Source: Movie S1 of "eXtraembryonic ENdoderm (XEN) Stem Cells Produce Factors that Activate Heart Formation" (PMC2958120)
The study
The authors differentiate mouse embryonic stem (ES) cells as embryoid bodies (EBs), three-dimensional aggregates that form many cell types, including heart muscle cells. They test whether medium conditioned by extraembryonic endoderm cell lines (XEN, PYS2, END2) changes cardiomyocyte differentiation.

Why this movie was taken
It shows the untreated condition, with no conditioned medium added, at day 10 of differentiation. The ES cells (line CGR8-MHCα-IRES::GFP) carry green fluorescent protein under the MHCα (alpha myosin heavy chain) promoter, used as a reporter of cardiomyocytes. Green marks cells in which the reporter is active; cells without GFP are not visible on the black background. There is one panel, showing green fluorescence only in the frames supplied. Frame interval, total real duration, magnification and scale are not given, and no clock or scale bar is printed.

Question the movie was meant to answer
In untreated EBs, where is the reporter expressed, and do the reporter-expressing areas show any movement over the recording; if so, of what kind?

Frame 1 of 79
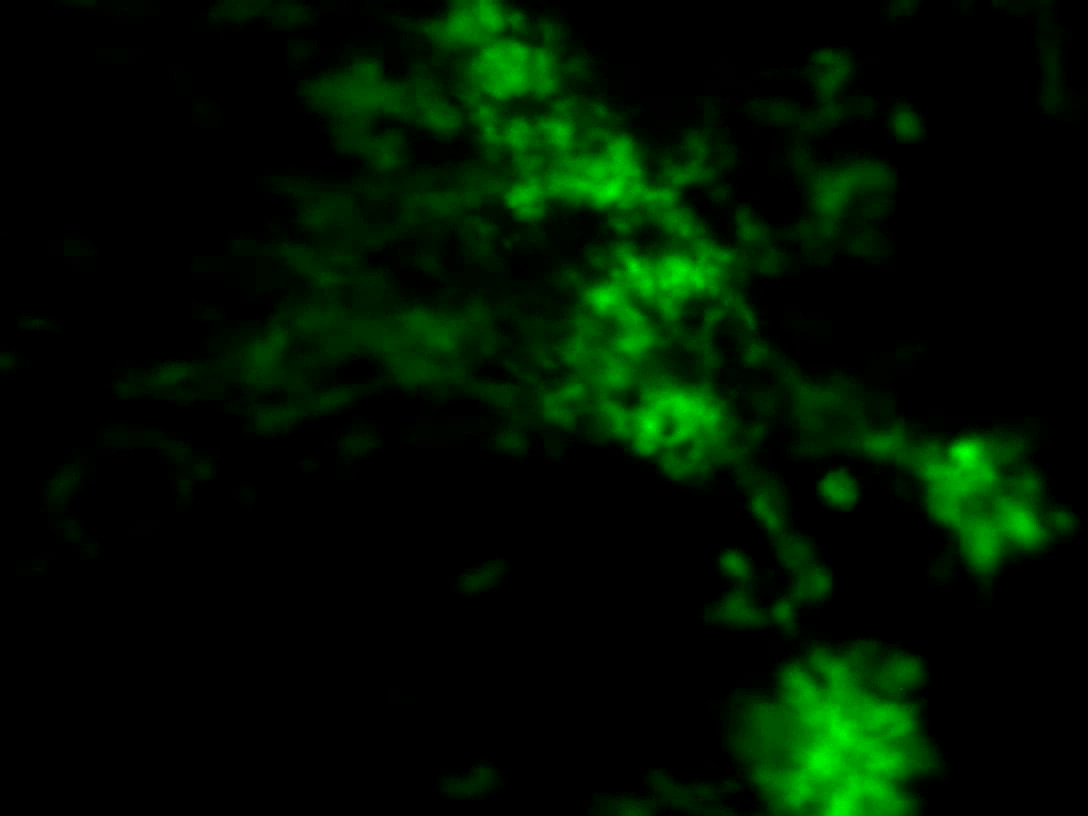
By day 10 without conditioned medium, the embryoid body has already produced many cells that have switched on the MHCα promoter, so cardiac differentiation has proceeded without signals from added extraembryonic endoderm medium. The remaining cues presumably come from the embryoid body's own cells, the basic medium, or both. The reporter-positive cells are patchily distributed: a dense, irregular tract of reporter-expressing tissue gives way to a fainter, streaky sheet on one flank, while two compact clusters lie apart from it. One cluster appears joined to the tract by a dim bridge, and thin strands and a few rounded, probably single, cells occupy the gaps. The dark regions may well hold other cell types, since only reporter-active cells are visible. Brightness mixes promoter activity with tissue thickness and focus, so the dimmer sheet need not be less mature.

In other mouse ES cell cultures, beating foci are seen in attached embryoid bodies from about this day (PMC5347996). Pacemaker-like cells depolarise, gap junctions pass the excitation on, and calcium entry triggers further release from the sarcoplasmic reticulum, driving myosin along actin. Alpha myosin heavy chain is part of that motor, but its promoter reporter shows cardiac identity, not contraction. One frame cannot reveal beating. The recording will test whether these areas shorten and relax rhythmically, and whether separate clusters move together, which would suggest electrical or mechanical coupling.

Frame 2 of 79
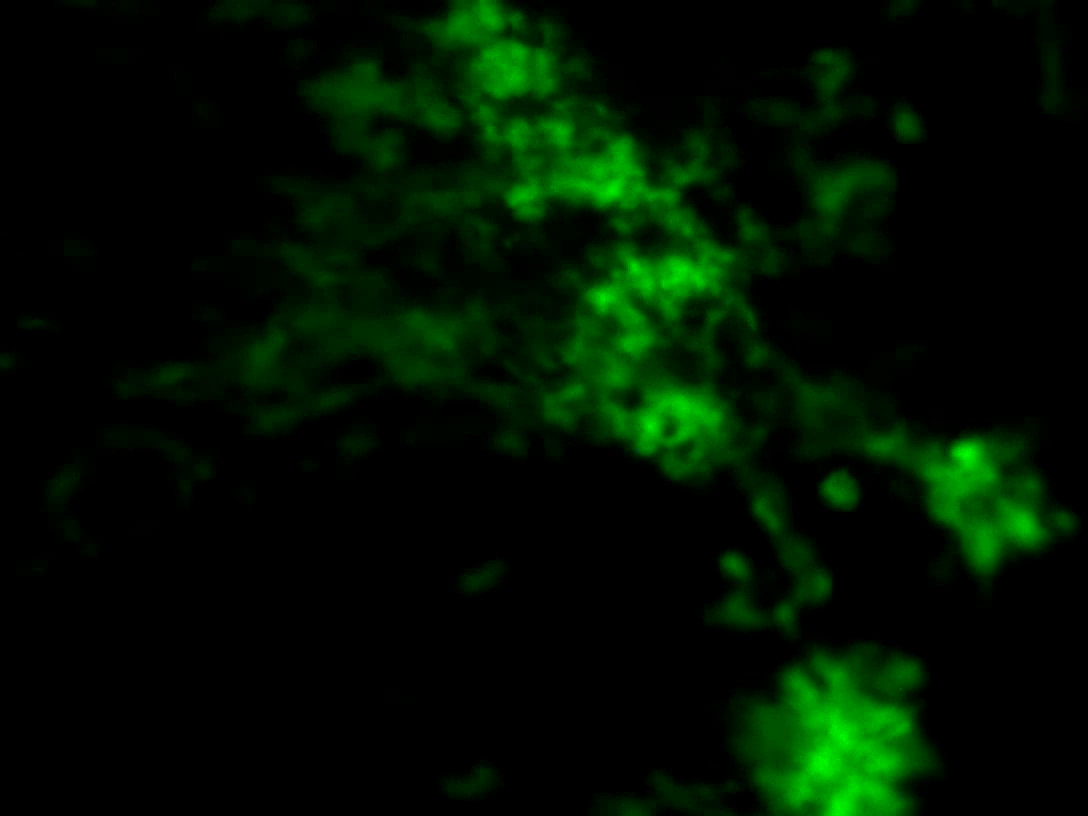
The reporter-expressing tissue is already moving, and its parts move in opposite senses. The large compact cluster draws its upper margin inward, and the strand's free end and the isolated rounded cell shift toward that cluster. Over the same interval the bridged cluster's lower lobe extends slightly, and the streaky sheet slides back, away from the tract. A small reporter-positive patch far from the tract stays put, so drift of the whole embryoid body does not explain these movements.

The simplest reading is that we have joined the tissue part-way through a contraction: the bridged cluster and sheet are beginning to let go while the large cluster is still pulling in. Calcium-triggered sliding of myosin along actin would pull a cluster's edges inward, and calcium removal with elastic recoil would let them out. The regions would then be out of step by less than one frame interval, as expected if excitation or pull takes time to reach the large cluster. Two frames alone cannot show that this is a repeated beat. GFP persists for hours and does not follow calcium or voltage, so the movement has to carry the evidence.

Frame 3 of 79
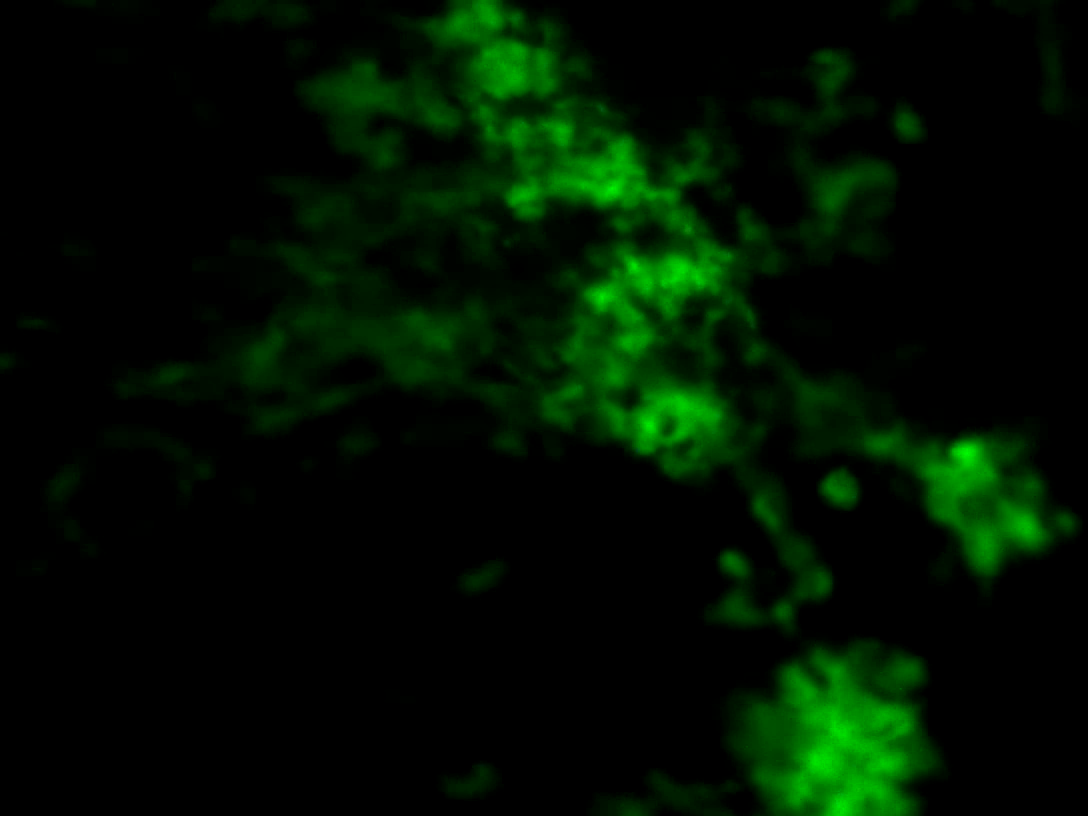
The reporter-expressing tissue relaxes. The large compact cluster spreads its upper margin back outward, and the strand's free end retreats from it. The bridged cluster's lower tip re-extends, the sheet finishes sliding back, and the lower tract, which had been pulled toward the strand, returns as well. The distant reporter-positive patch again holds its place, so this is movement within the tissue, not drift or a shift of the stage.

This completes the release that had begun in the bridged cluster one frame earlier, and makes a contraction the best reading of the first two frames. Cytosolic calcium would be pumped back into the sarcoplasmic reticulum and out of the cell, myosin would let go of actin, and stretched matrix and neighbouring cells would pull the clusters open. Strand cells may contract themselves or be dragged through neighbours without GFP; the movement alone does not say which. A focus change would not move the large cluster's margin, the strand and the bridged tip back in different directions. One contraction is not yet a rhythm.

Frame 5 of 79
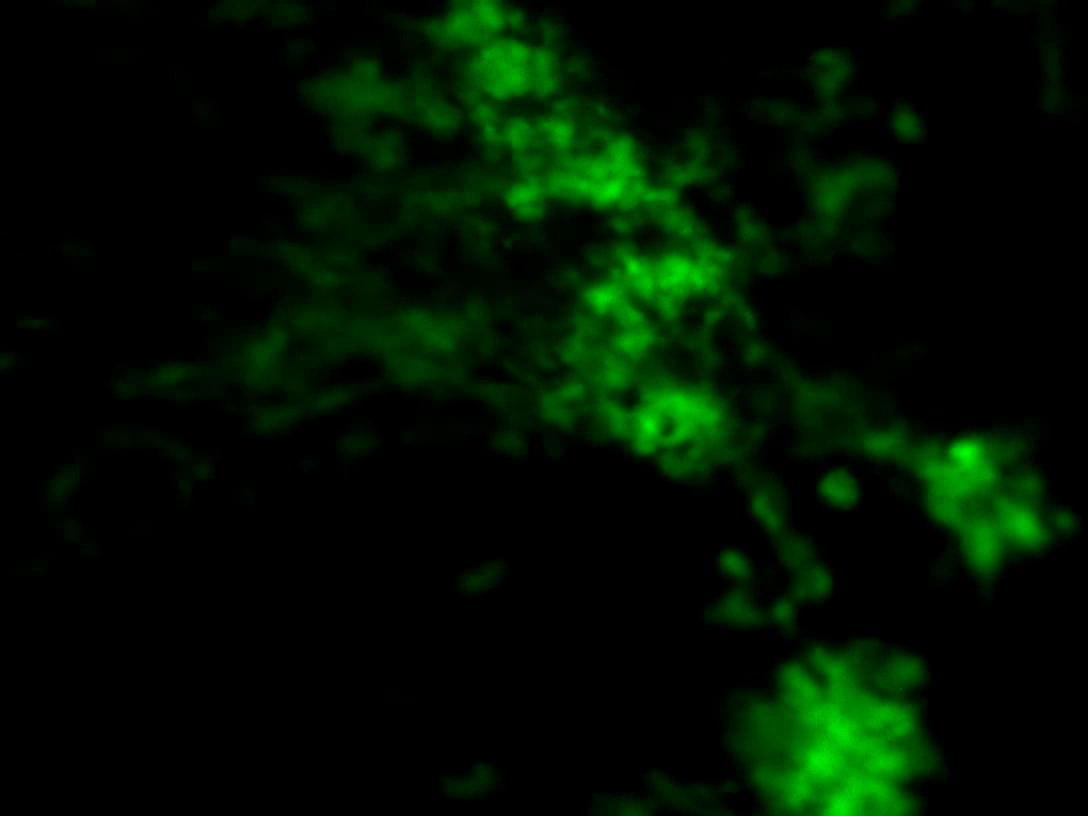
The tissue pauses through frame 4 and then, at frame 5, starts to contract again in some places but not others. The bridged cluster's lower lobe begins to retract, and the sheet and the upper part of the tract start to shift toward the tract's centre. The large cluster and the strand have not yet shortened. The large cluster's upper margin instead bulges very slightly toward the tract.

A staggered start like this fits excitation that reaches the sheet, upper tract and bridged cluster before it reaches the large cluster. The small outward bulge could be a passive stretch, with still-relaxed cells pulled by tissue that is already shortening, although it is less than a quarter of the inward movement seen at frame 2 and I would hold it loosely. Frames 3 and 4, in which nothing moves, give the relaxed reference shape, when cytosolic calcium should be low and few cross-bridges pull. With an unknown frame interval they do not say how long that pause lasts.

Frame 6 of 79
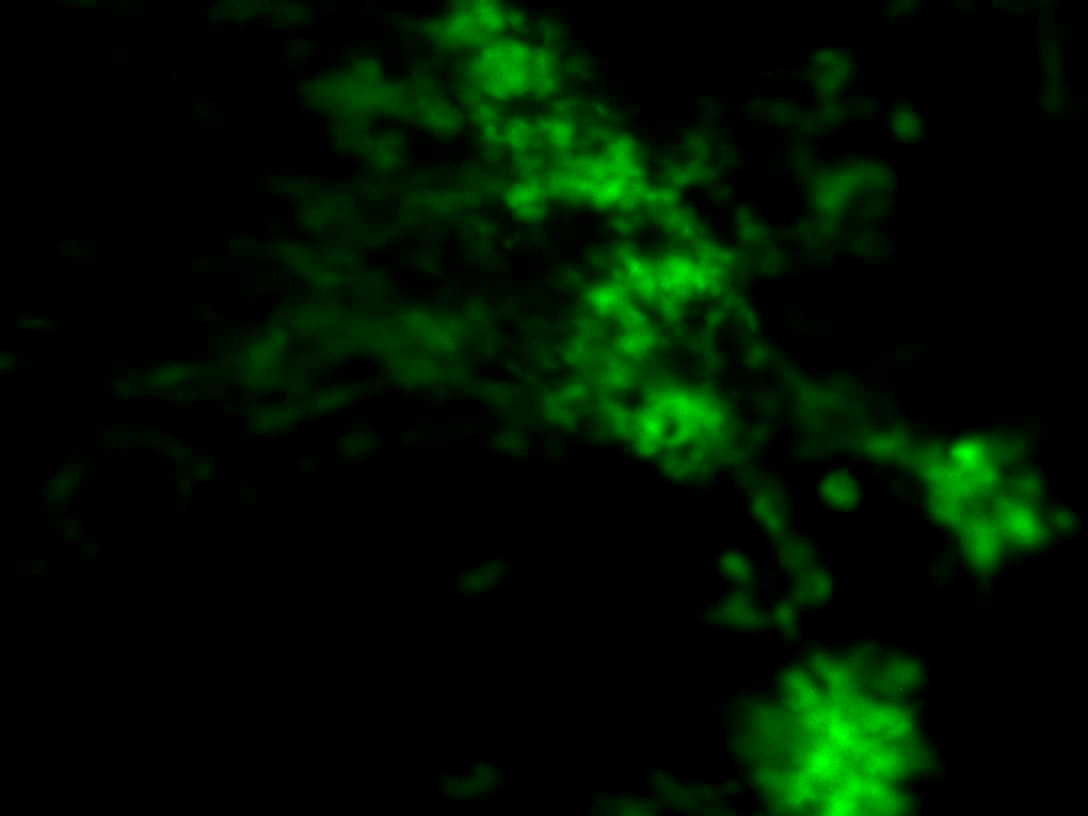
The embryoid body contracts as a connected tissue. The large compact cluster pulls in from all sides toward its own middle, and the bridged cluster tightens with its lower tip retracting, each losing about 5% of its visible area. The strand's free end and the isolated cell shift toward the large cluster. The tract and the streaky sheet move too: the sheet slides toward the tract, and the lower tract shifts toward the bridge and strand. These areas change much less in size than in position, so they are partly carried along.

This is the same pattern as at the start, now with the large cluster joining the bridged cluster that began one frame earlier. Cytosolic calcium would rise, expose actin to myosin, and let each cluster pull its edges in. Opposing directions in neighbouring regions, with the distant patch still, rule out drift. The sheet may be pulled by the tract or be contracting weakly itself. The order, bridged cluster first and large cluster later, suggests one excitation or one pull spreading through the tissue, but two separate pacemakers slightly out of step are also possible.

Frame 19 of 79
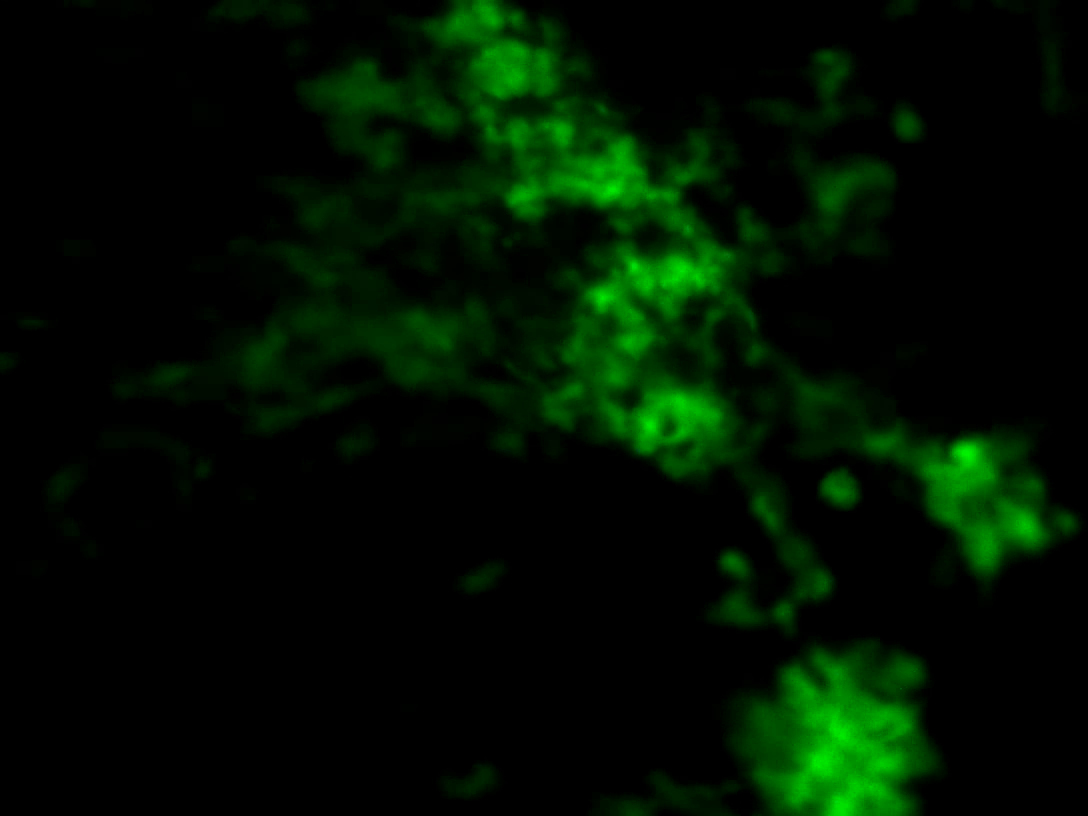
The reporter-expressing tissue beats regularly, and frame 19 catches it almost fully relaxed. Since frame 6 it has contracted at frames 10, 14 and 18, every four frames, and recovered each time within about one frame. At each peak both clusters tighten, the bridged cluster by about 6–8% of its visible area and the large cluster by about 6%; the sheet slides toward the tract, and the lower tract shifts and shortens slightly. At frame 19 the bridged cluster's tip is out again, while the large cluster's upper margin is still a little drawn in.

Regular spacing and a return to the same shape make spontaneous beating the clear reading; drift or a focus slip would not repeat like this. Relaxation probably follows calcium being pumped back into the sarcoplasmic reticulum and out of the cell, with elastic recoil restoring the outline. The large cluster's small remnant at frame 19 again places it slightly behind the bridged cluster. The tract moves about as far as the clusters at some points but shortens much less, so expression of the reporter does not tell how strongly a region shortens. The unchanged resting shape shows no lasting remodelling.

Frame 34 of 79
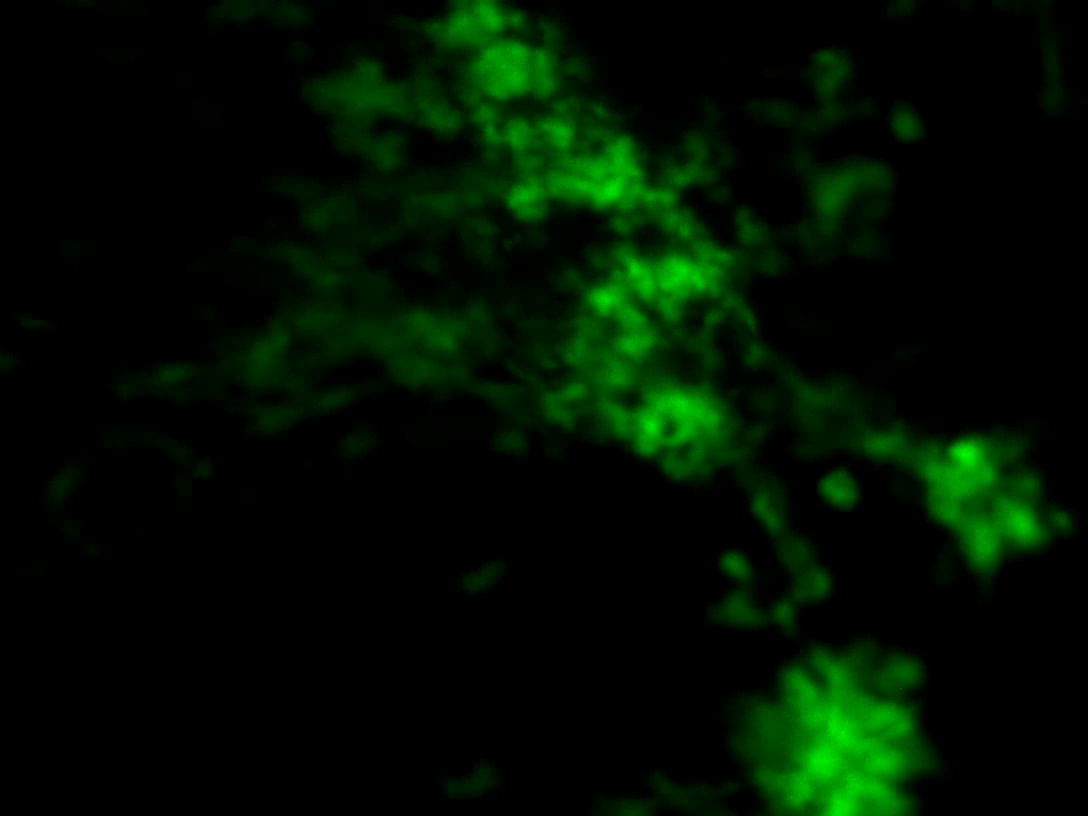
The embryoid body keeps beating, with contractions at frames 22, 26, 30 and 34, still four frames apart. At frame 34 the bridged cluster is strongly tightened, by about 6% of its visible area, and the sheet is drawn toward the tract. The large cluster is only partly tightened, by about 3%. At frame 31, just after an earlier beat, the bridged cluster has let go while the large cluster's upper margin is still drawn in. Both observations place the large cluster later in the same beat.

The large cluster's shallower appearance therefore need not mean a weaker contraction; its peak may now fall between frames. A slow slide of the beat relative to the frames would do this if the true interval is slightly longer than four frames. The steady order, bridged cluster and sheet first and large cluster after, fits a single source whose excitation or pull reaches the large cluster last. Repeated shortening continues because calcium is cleared after each beat and the myofilaments release. The beating areas have not spread, broken up or visibly lost their attachments.

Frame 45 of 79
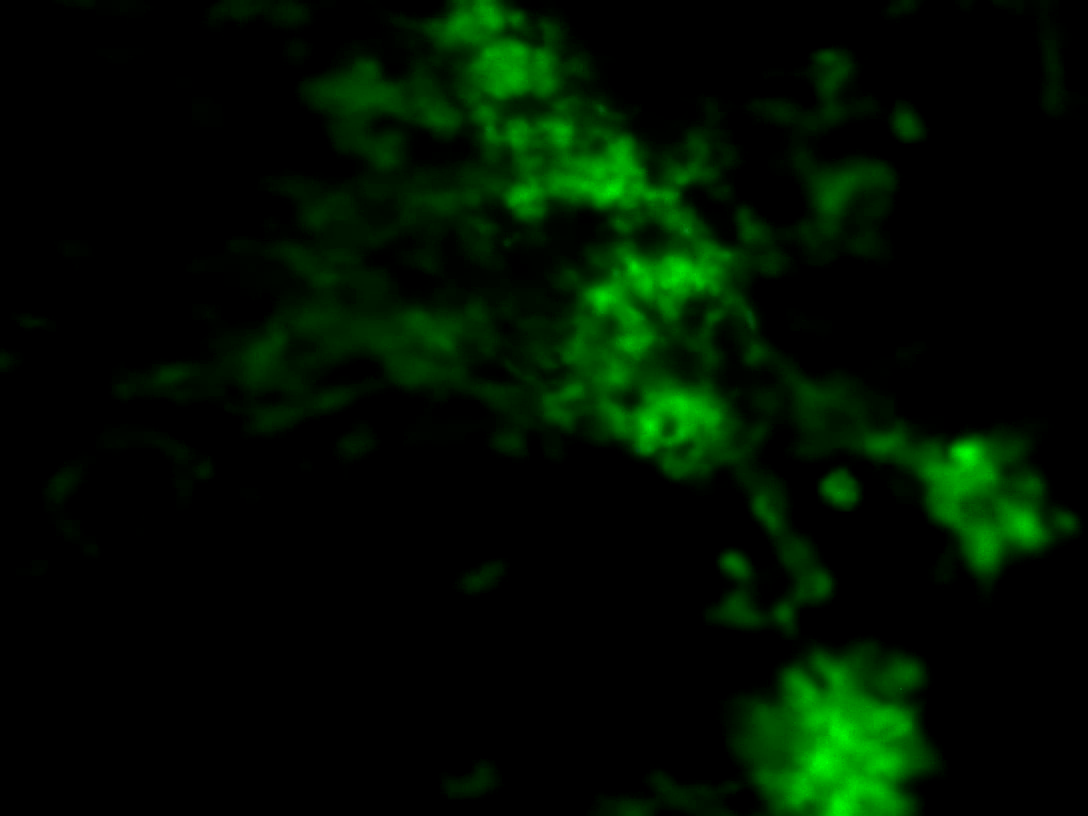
Frame 45 catches the tissue late in a contraction: the bridged cluster has mostly let go, but the large cluster is still drawn in and the strand's free end is shifted toward it. Beating has continued without a break. The large cluster completes the frame-34 beat at frame 35, and further beats fall at frames 39–40 and 44–45. In each, the bridged cluster tightens most in the first frame and the large cluster remains drawn in, its upper margin farthest, in the second. The interval is now five frames instead of four.

Because each beat now spreads over two frames, the order is easy to see. The sheet and bridged cluster lead, and the large cluster with the strand follows by less than about one frame interval. Slow conduction through cells without GFP, or a mechanical pull that triggers the large cluster, could each give this delay. The longer interval could mean that the pacemaking cells have slowed, but uneven frame timing would look the same. The clusters still reopen fully between beats, so their cells are relaxing normally and there is no cumulative shortening.

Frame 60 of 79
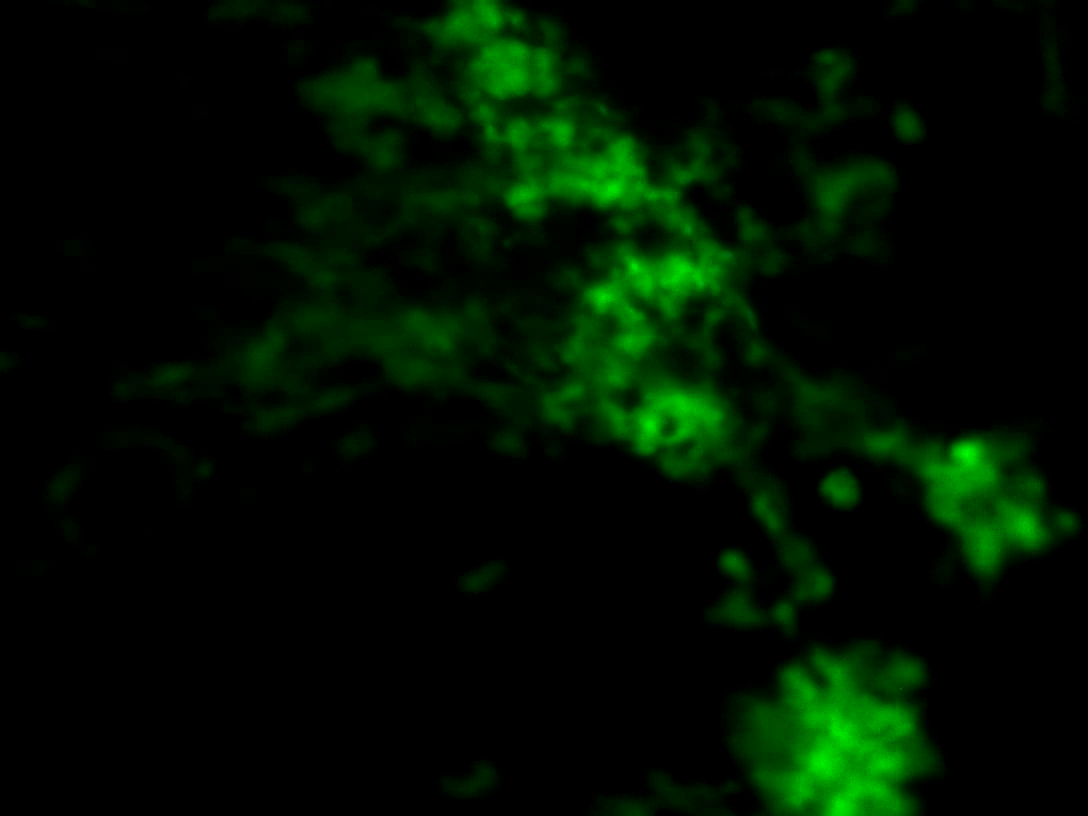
The embryoid body continues to beat, and frame 60 shows it just after a contraction. Beats fall at frames 49–50, 54–55 and 59. At frame 59 both clusters tighten strongly, the bridged one by about 7% and the large one by about 5% of visible area, and the sheet slides toward the tract. By frame 60 the bridged cluster has reopened, while the large cluster's upper margin is still slightly drawn in. At frame 54 the bridged cluster has already begun to shorten while the large cluster is still relaxed; at frame 55 the large cluster is fully tightened.

That sequence shows a later start in the large cluster, not simply a longer contraction. A shared excitation arriving late is the simplest explanation, with mechanical triggering as an alternative. The resting layout is otherwise constant: no group of cells visibly switches the reporter on or off, and the isolated rounded cell moves with each beat but returns to nearly the same place. Adhesions to neighbours and matrix, including cells without GFP, probably anchor the tissue so that each shortening is elastically reversed.

